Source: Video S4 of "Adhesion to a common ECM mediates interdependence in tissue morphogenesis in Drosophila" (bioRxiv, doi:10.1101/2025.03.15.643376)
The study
The authors film living Drosophila embryos during dorsal closure, when the two lateral epidermal sheets stretch and meet at the dorsal midline. At about the same stages the dorsal trunks, the main multicellular tubes of the tracheal (respiratory) system, move from the sides of the embryo to a more dorsal position. The authors ask how the development of these two tissues is related.

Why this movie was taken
It is a high-resolution confocal time-lapse of dorsal trunk cells, taken to see their outlines more closely than in whole-embryo light-sheet movies. Red is btl>CD4::mIFP, a membrane marker expressed in tracheal cells. Cyan is sqh-Gap43::mCherry, a membrane marker expressed in all cells and used here to label the epidermis. No other genetic change or treatment is stated. A title card comes first, then a single panel with a clock in minutes; the last frame reads 70 min. Scale bar 5 µm. The frame interval, the orientation of the view and whether frames are projections or single planes are not stated.

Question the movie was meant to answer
What do the dorsal trunk cells look like over time, and how do their shape and position relate to the epidermis?

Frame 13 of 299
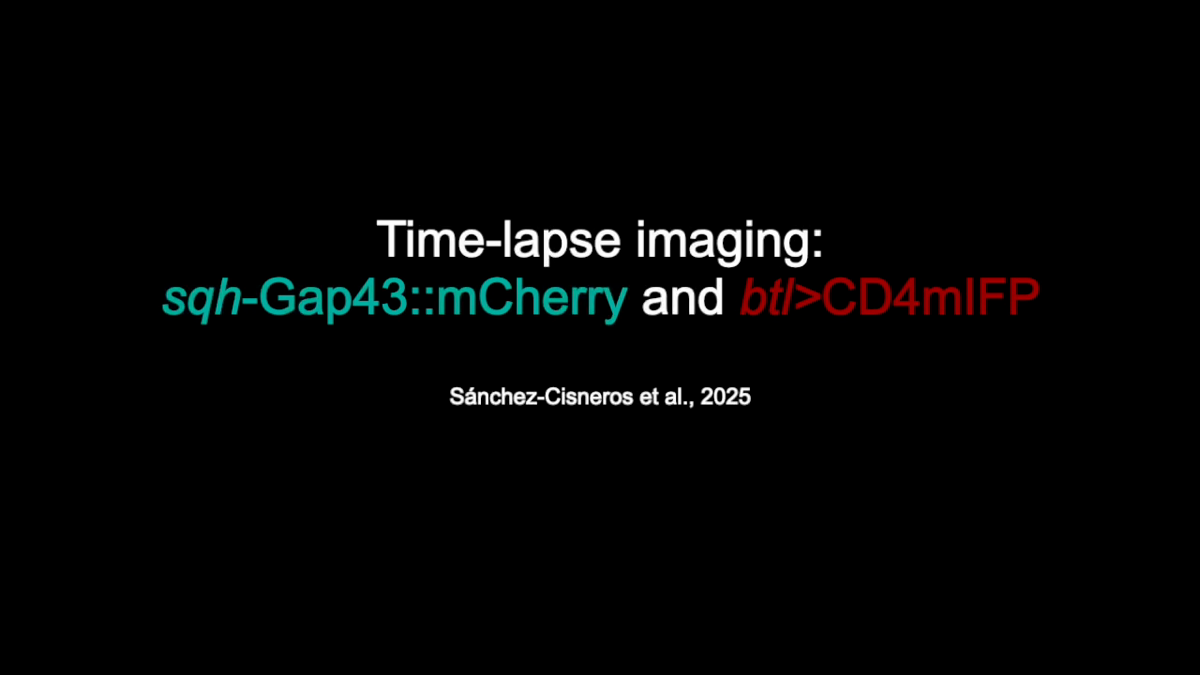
The system is two epithelia moving through the same flank of a Drosophila embryo. The epidermis is the outer sheet; in dorsal closure its cells elongate dorsoventrally while the amnioserosa between the two sheets contracts and an actomyosin cable forms along the leading edge, together bringing the sheets to the midline. Beneath it lies the dorsal trunk, a tube whose cells surround a lumen with their apical faces and turn their basal faces outward. From other work, tracheal cells invaginate from the ectoderm, migrate toward FGF (Branchless) through the receptor Breathless, and fuse segment by segment into a continuous trunk.

The trunk shifts dorsally at about the time the epidermis does. It could crawl by itself, be carried by attachment to the epidermis, or be pulled by its own dorsal branches or other neighbours. Membrane outlines can help: basal protrusions reaching toward the epidermis would suggest active contact, whereas smooth outlines moving in step would fit passive carriage, though neither would prove the cause. CD4::mIFP, driven by btl, outlines tracheal cells, while Gap43::mCherry marks every cell's membrane, so it will not be exclusively epidermal.

This frame is only the title card naming both markers, so no tissue is visible and the starting state remains unknown.

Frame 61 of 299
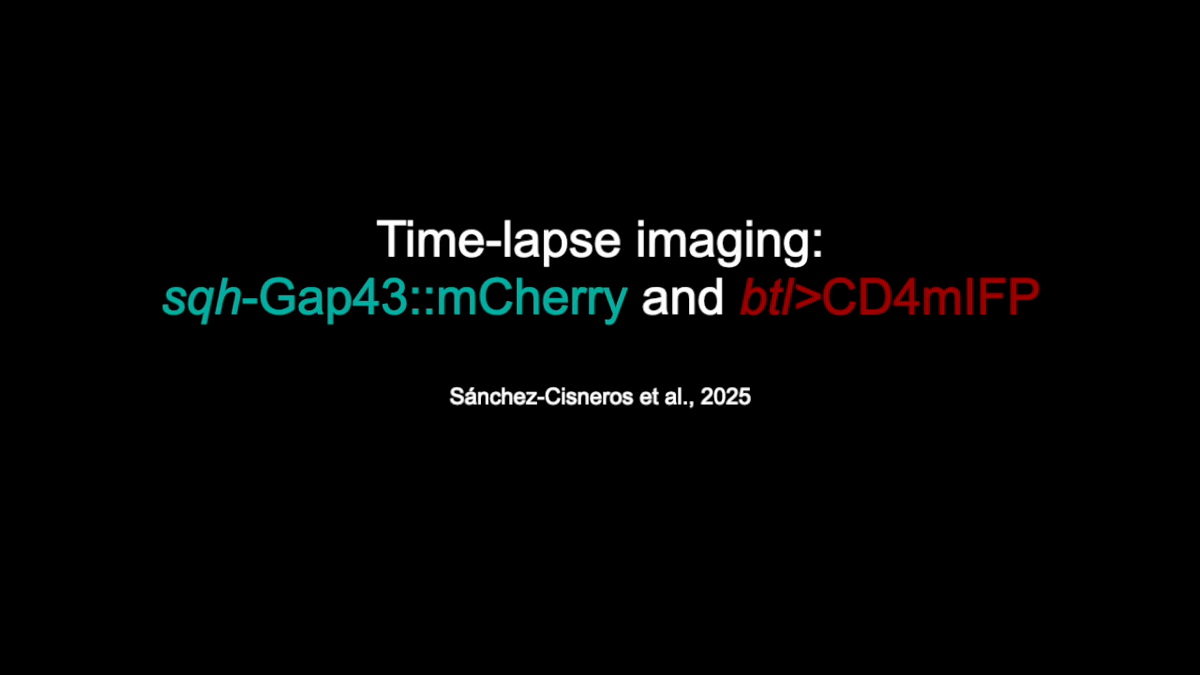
Neither tissue has come into view yet: the title card persists through this interval, so the trunk and epidermis cannot be said to have moved, changed shape or touched. No developmental time can be assigned to these frames either, because the clock has not started, and the earlier note's open question of how the trunk moves dorsally stands exactly where it was.

When the cells appear, the useful first reading will be the baseline: whether the trunk cells already form a continuous tube, and whether their basal membranes, outlined by CD4::mIFP, are smooth or already extend protrusions toward the Gap43::mCherry-labelled epidermis. Protrusions present from the outset would mean that any contact began before the recording, whereas their later appearance would let us time it against epidermal movement.

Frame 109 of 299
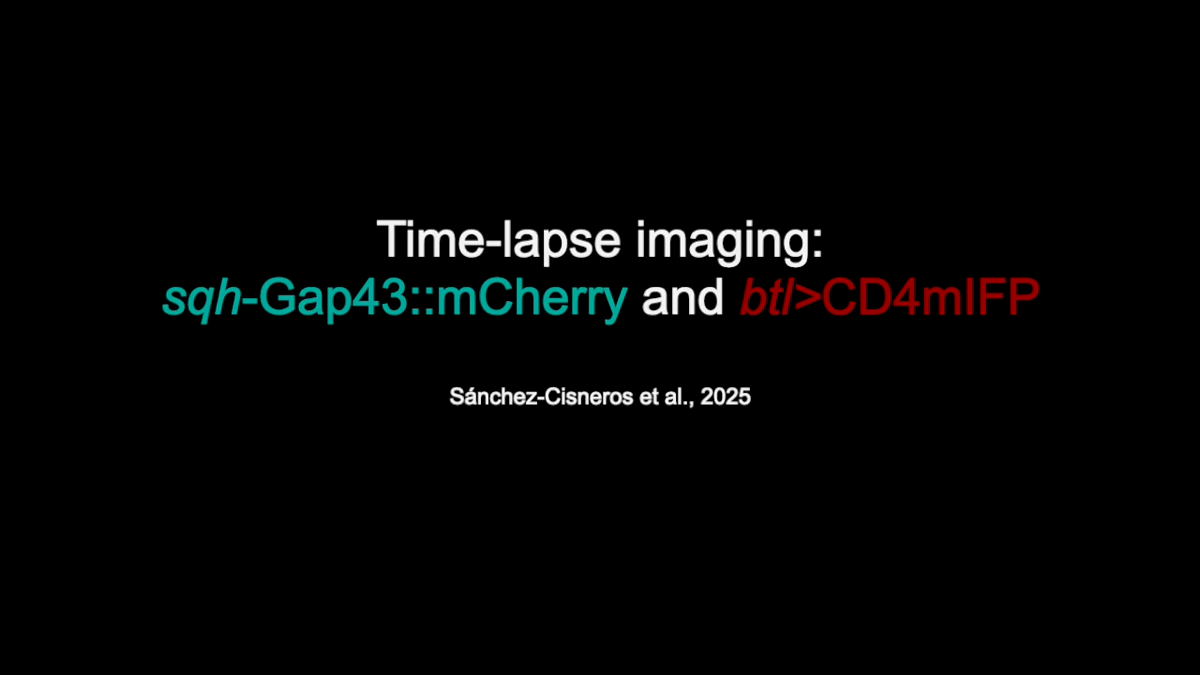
The trunk and epidermis are still out of view, since the title card runs through this interval. No biological time has passed on the movie's clock, and nothing can be said yet about the shape, contact or movement of either tissue.

One caution applies to the comparison ahead. Dorsal trunk cells should carry both membrane markers, because Gap43::mCherry is expressed in every cell, so overlap of the two signals would not by itself show that trunk and epidermis touch. Stronger evidence would be CD4::mIFP-labelled protrusions that end at epidermal outlines and stay with the same epidermal cells as these move. Even then, if the frames are projections, a protrusion passing beneath an epidermal cell could look like one attached to it.

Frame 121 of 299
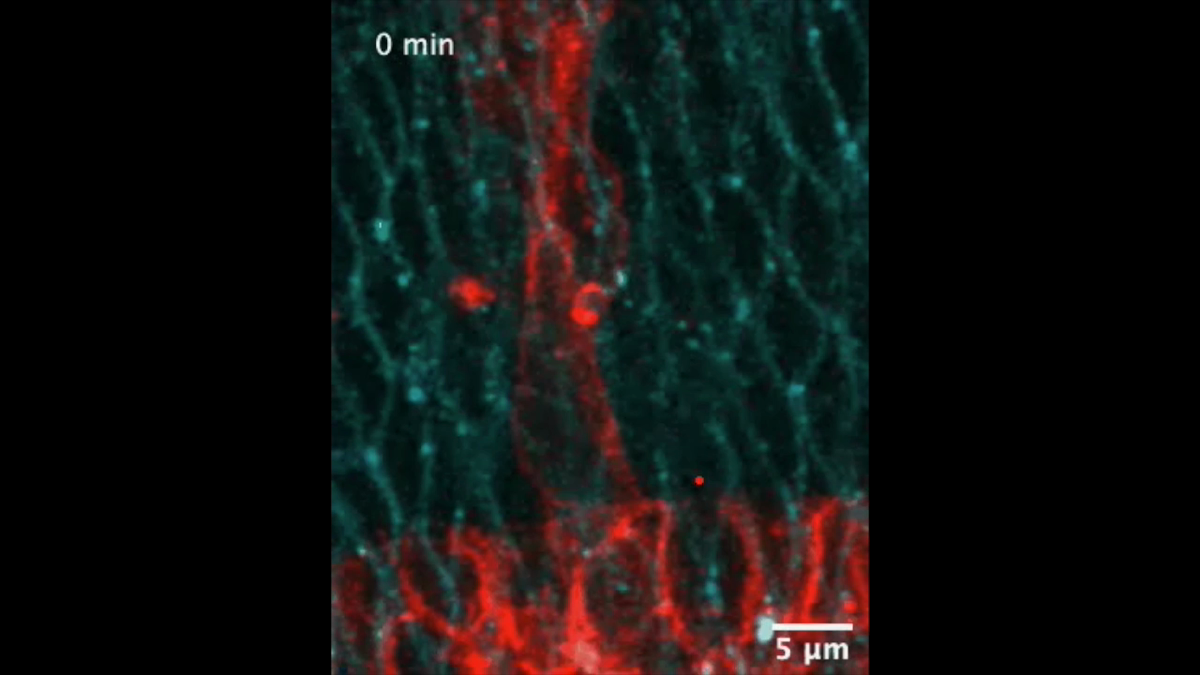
The trunk is already a multicellular epithelium at 0 min: CD4::mIFP outlines closely packed cells along its margin. A narrow tracheal process joins it to more tracheal tissue further out, probably a dorsal branch, which would make that direction dorsal. The cell at the branch base is long, broad at the trunk and tapering away from it, a shape that fits a cell stretched during branch outgrowth, though tension cannot be read from shape alone.

The Gap43::mCherry-labelled epidermal cells are elongated roughly parallel to this branch, as expected of dorsoventral stretching during closure. Many trunk-cell borders run the same way, so the two tissues share an axis. Some epidermal outlines continue across the trunk margin, suggesting overlap in depth but not proving contact.

The trunk's free edge is scalloped, with no long protrusions resolved at this baseline. The rounded CD4::mIFP bodies beside the branch may be blebs or cell fragments. Movement cannot yet be judged.

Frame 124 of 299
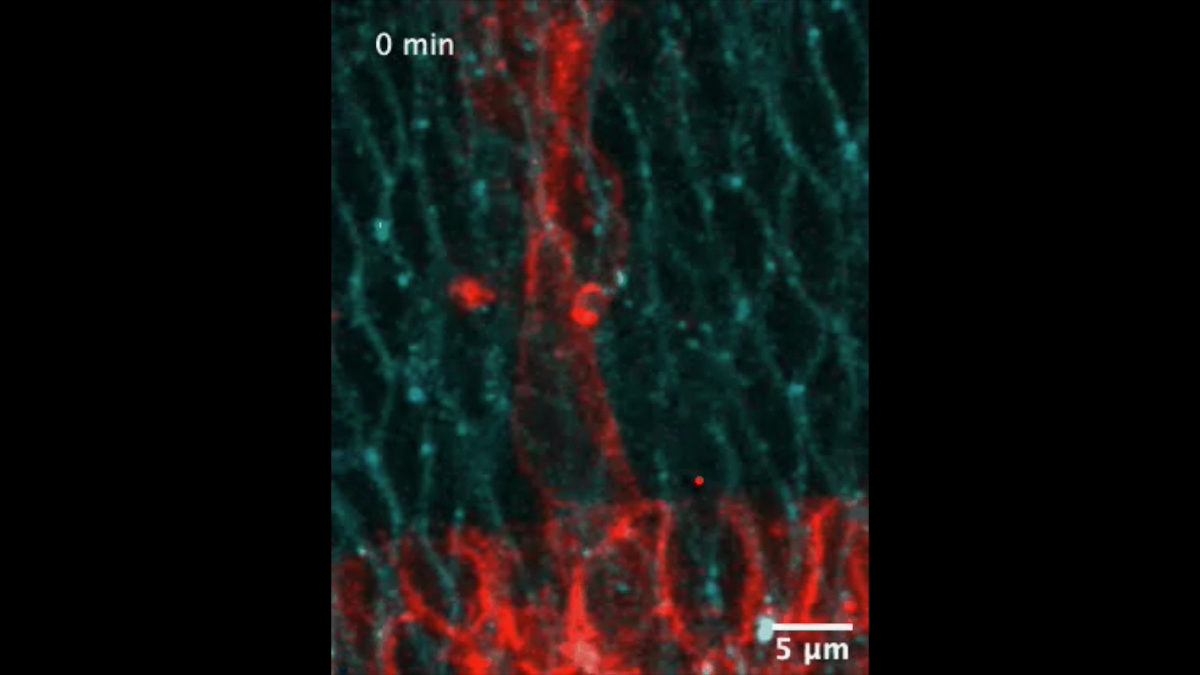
The trunk and epidermis show no biological change here: the clock stays at 0 min and every CD4::mIFP and Gap43::mCherry outline keeps its place. This is one recorded moment held over several frames, so the stillness does not mean the tissues were resting or that closure had paused.

The held view does sharpen the baseline. The trunk cells end dorsally along a fairly level front, with their lateral borders running roughly perpendicular to it. This edge is blunter than the "scalloped" I called it earlier. A shared front would suit cells held together as one epithelium, but it cannot tell us whether they crawl, are pulled or are carried. The small isolated spot just beyond the front, near the branch base, is evenly bright, sharply round and about 0.3 µm across, so it is most likely a mark added by the authors to point out this site rather than membrane, and it should not be counted as a protrusion tip. Any fine protrusions that appear later can be judged against this edge.

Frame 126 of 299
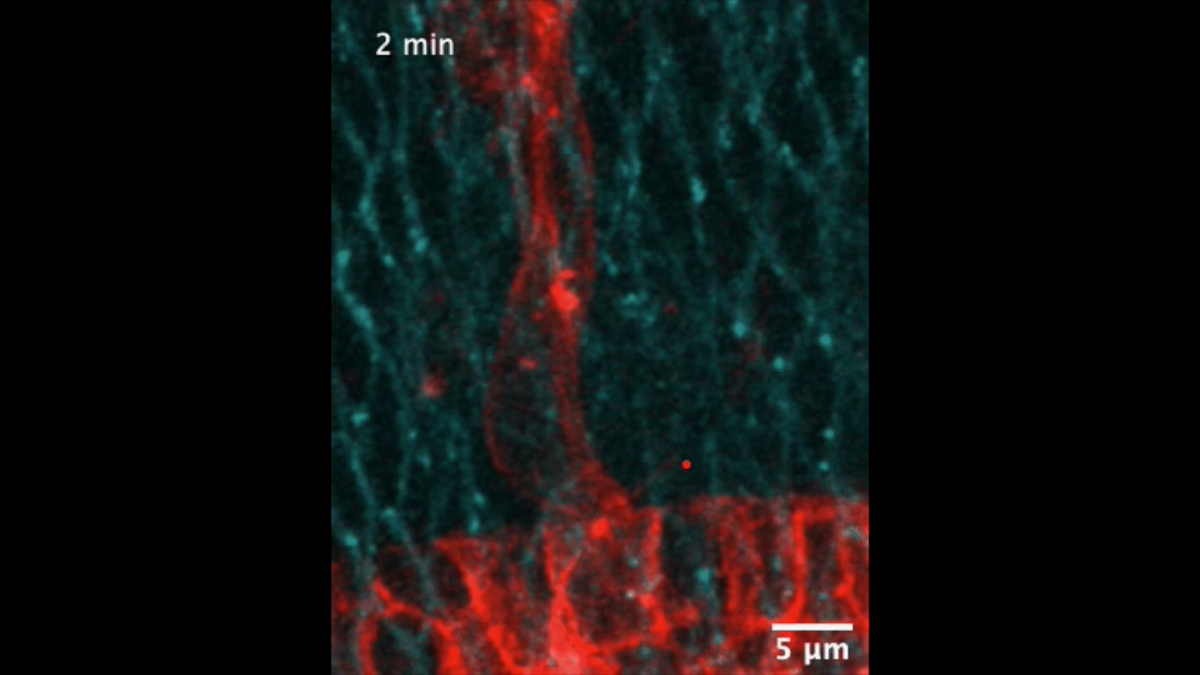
A trunk cell at the branch base probably has a filopodium: by 2 min CD4::mIFP shows a faint, straight process about 4 µm long, running obliquely from its dorsal corner into the space beneath or beside the epidermis. Its far end stops just short of the authors' small round mark, which therefore probably points out this protrusive site. In other migrating tracheal cells, such processes are built from bundled actin and probe for FGF or matrix. Here, contact with an epidermal cell is not shown.

The trunk, the branch and the Gap43::mCherry outlines all shift sideways by about 1 µm, so most of the branch's displacement is shared motion of the embryo. Its basal cell now bulges on one side, a change of shape that this shift does not explain. The trunk's dorsal front has barely advanced, although its edge signal is more continuous. A small change in focal depth could explain part of both changes, so neither yet indicates pulling or crawling.

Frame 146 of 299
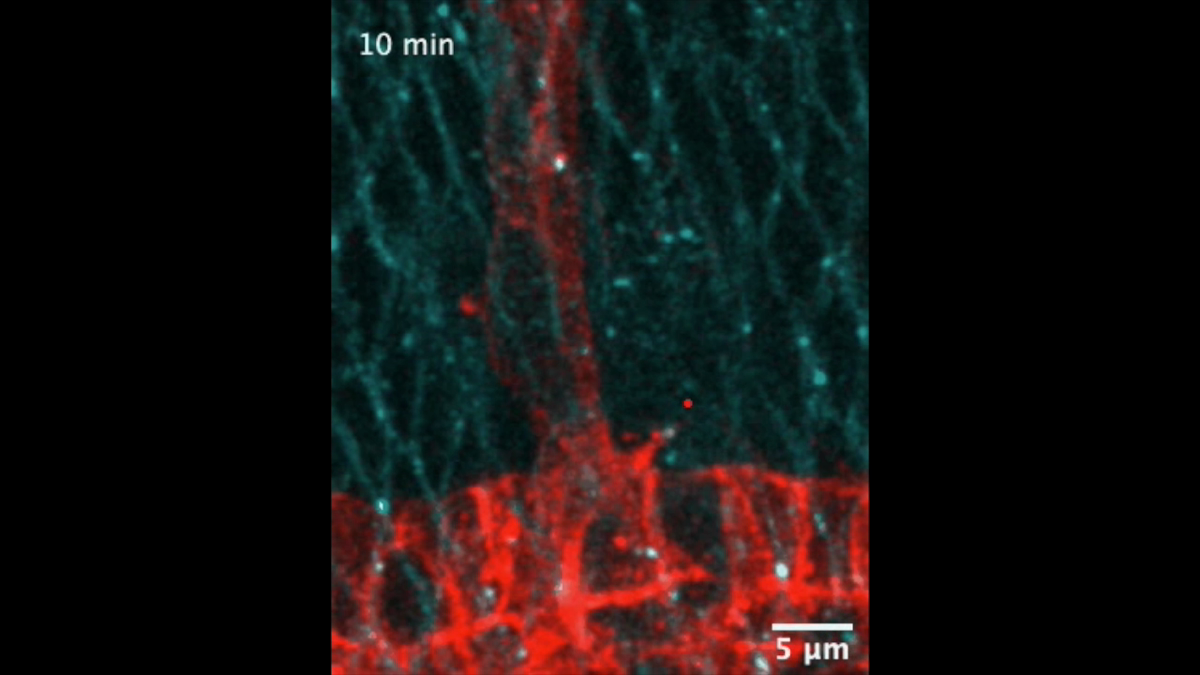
The trunk cell at the branch base is remodelling its dorsal edge: the faint filament seen at 2 min has given way by 8-10 min to a thicker, irregular CD4::mIFP protrusion, roughly 3 µm long and pointing the same way, with the tip marker lying ahead of it. Such broadening is probably driven by branched actin around a filopodial core, though actin is not labelled. At 6 min a neighbouring cell briefly raised a low bulge that was gone by 8 min, so the edge is exploratory rather than smooth, which weakens purely passive carriage. A bright Gap43::mCherry spot sits near the tip, but this marker cannot say whose membrane it is.

The trunk front has moved about 2-3 µm dorsally, with inner cell borders shifting the same way, so the cells probably move as a sheet. The branch has meanwhile straightened and its bulge flattened, as tension might do. Epidermal cells cannot be tracked well enough here to exclude drift or shared movement.

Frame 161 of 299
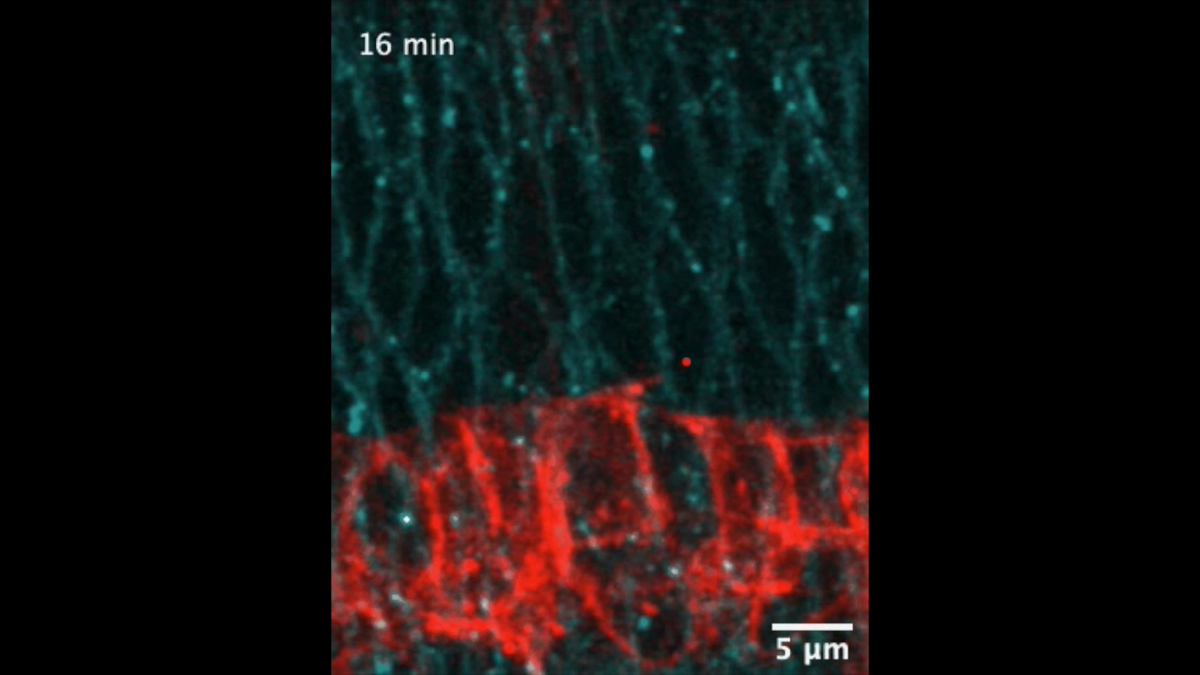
The trunk cell at the branch base keeps rebuilding one protrusion. At 12 min its CD4::mIFP-labelled edge splits into short fingers, by 14 min these have become a single cone with a faint filament toward the tip marker, and at 16 min the tip is slender and tilts along the front. Such switching between broad and thin forms fits cycles of actin growth and retraction, probably while exploring the space near the epidermis.

The front advances nearly 2 µm dorsally between 10 and 14 min, then another 1-3 µm in two minutes, most at the branch-base cell and its neighbour; inner borders gain nearly 2 µm in that step, so much of it is real movement. The branch fades abruptly at that step while Gap43::mCherry outlines sharpen, so the imaged depth has probably moved toward the epidermis, and the uneven part of the jump may be optical. The trunk edge remains bright there, suggesting that it lies close beneath the epidermis, with the branch mostly deeper; attachment is still unproven.

The branch's bulge had returned by 12-14 min, which weakens my earlier suggestion of tension.

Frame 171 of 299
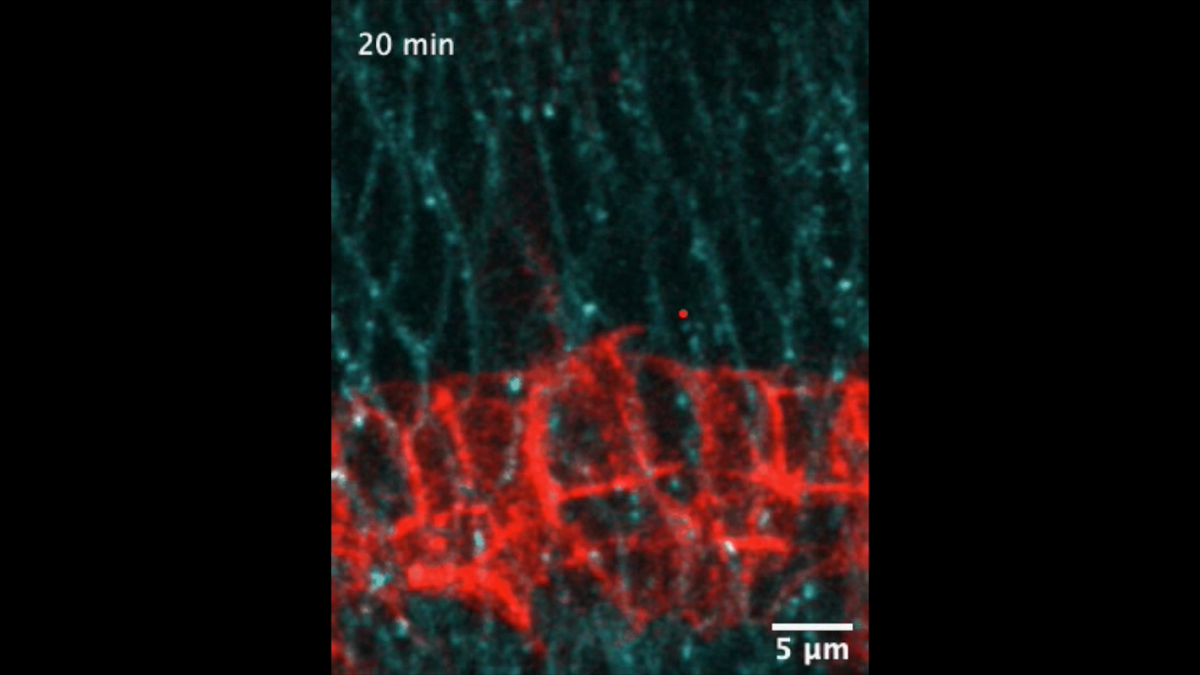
The trunk is translating dorsally as a unit rather than spreading from its leading edge: CD4::mIFP borders at the dorsal front, inside the trunk and toward its ventral side all shift about 2.5-3 µm, most of it between 18 and 20 min. Because the front does not fall back after its abrupt step at 16 min, focus alone is a less likely explanation for that step.

A Gap43::mCherry-labelled patch just ahead of the branch base keeps pace with the front, and a faint tracheal spot farther dorsally shifts similarly. Such common motion fits epidermis and trunk moving together, though sample drift would do the same.

The cell at the branch base keeps its protrusion for these 4 min, but the tip lies along the front and becomes hooked by 20 min, rather than lengthening ahead of the sheet. It may be exploring or tethered; neither contact nor traction is shown. This cell's rear border brightens, through junction remodelling or a focal change.

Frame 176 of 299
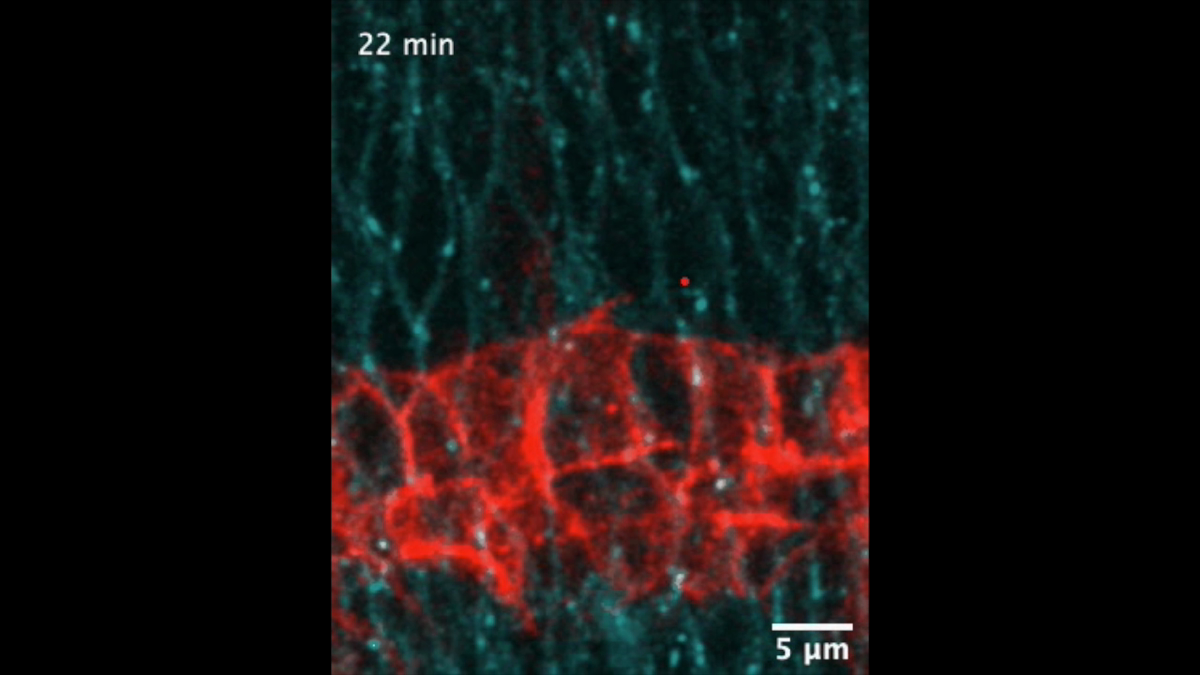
The trunk continues dorsally as one sheet. Between 20 and 22 min its inner junctions, ventral-side borders and most of its dorsal front all shift about 1.5-2 µm, and the front at the far left moves somewhat less. A Y-shaped Gap43::mCherry vertex just ahead of the front, probably epidermal, moves the same way by slightly over 1 µm, and the wider pattern of outlines ahead by about 2 µm. This is firmer evidence than the earlier patch for the two tissues moving together. The pace, about 0.7-0.9 µm/min, is high but not out of range: in other embryos the dorsal opening has been reported to close at about 16 nm/s, or 1 µm/min [PMC6027880], which would be about 0.5 µm/min per edge if that rate is shared between two edges. Embryo movement or drift may therefore add to the advance without accounting for all of it.

The protrusion at the branch base has lost its hook. It is now a broad-based, oblique finger with a thin tip, and its tip advances about as far as the trunk behind it. It is therefore being reshaped without net extension ahead of the sheet, which fits exploration or loose attachment better than a protrusion visibly leading the advance, but does not exclude traction.

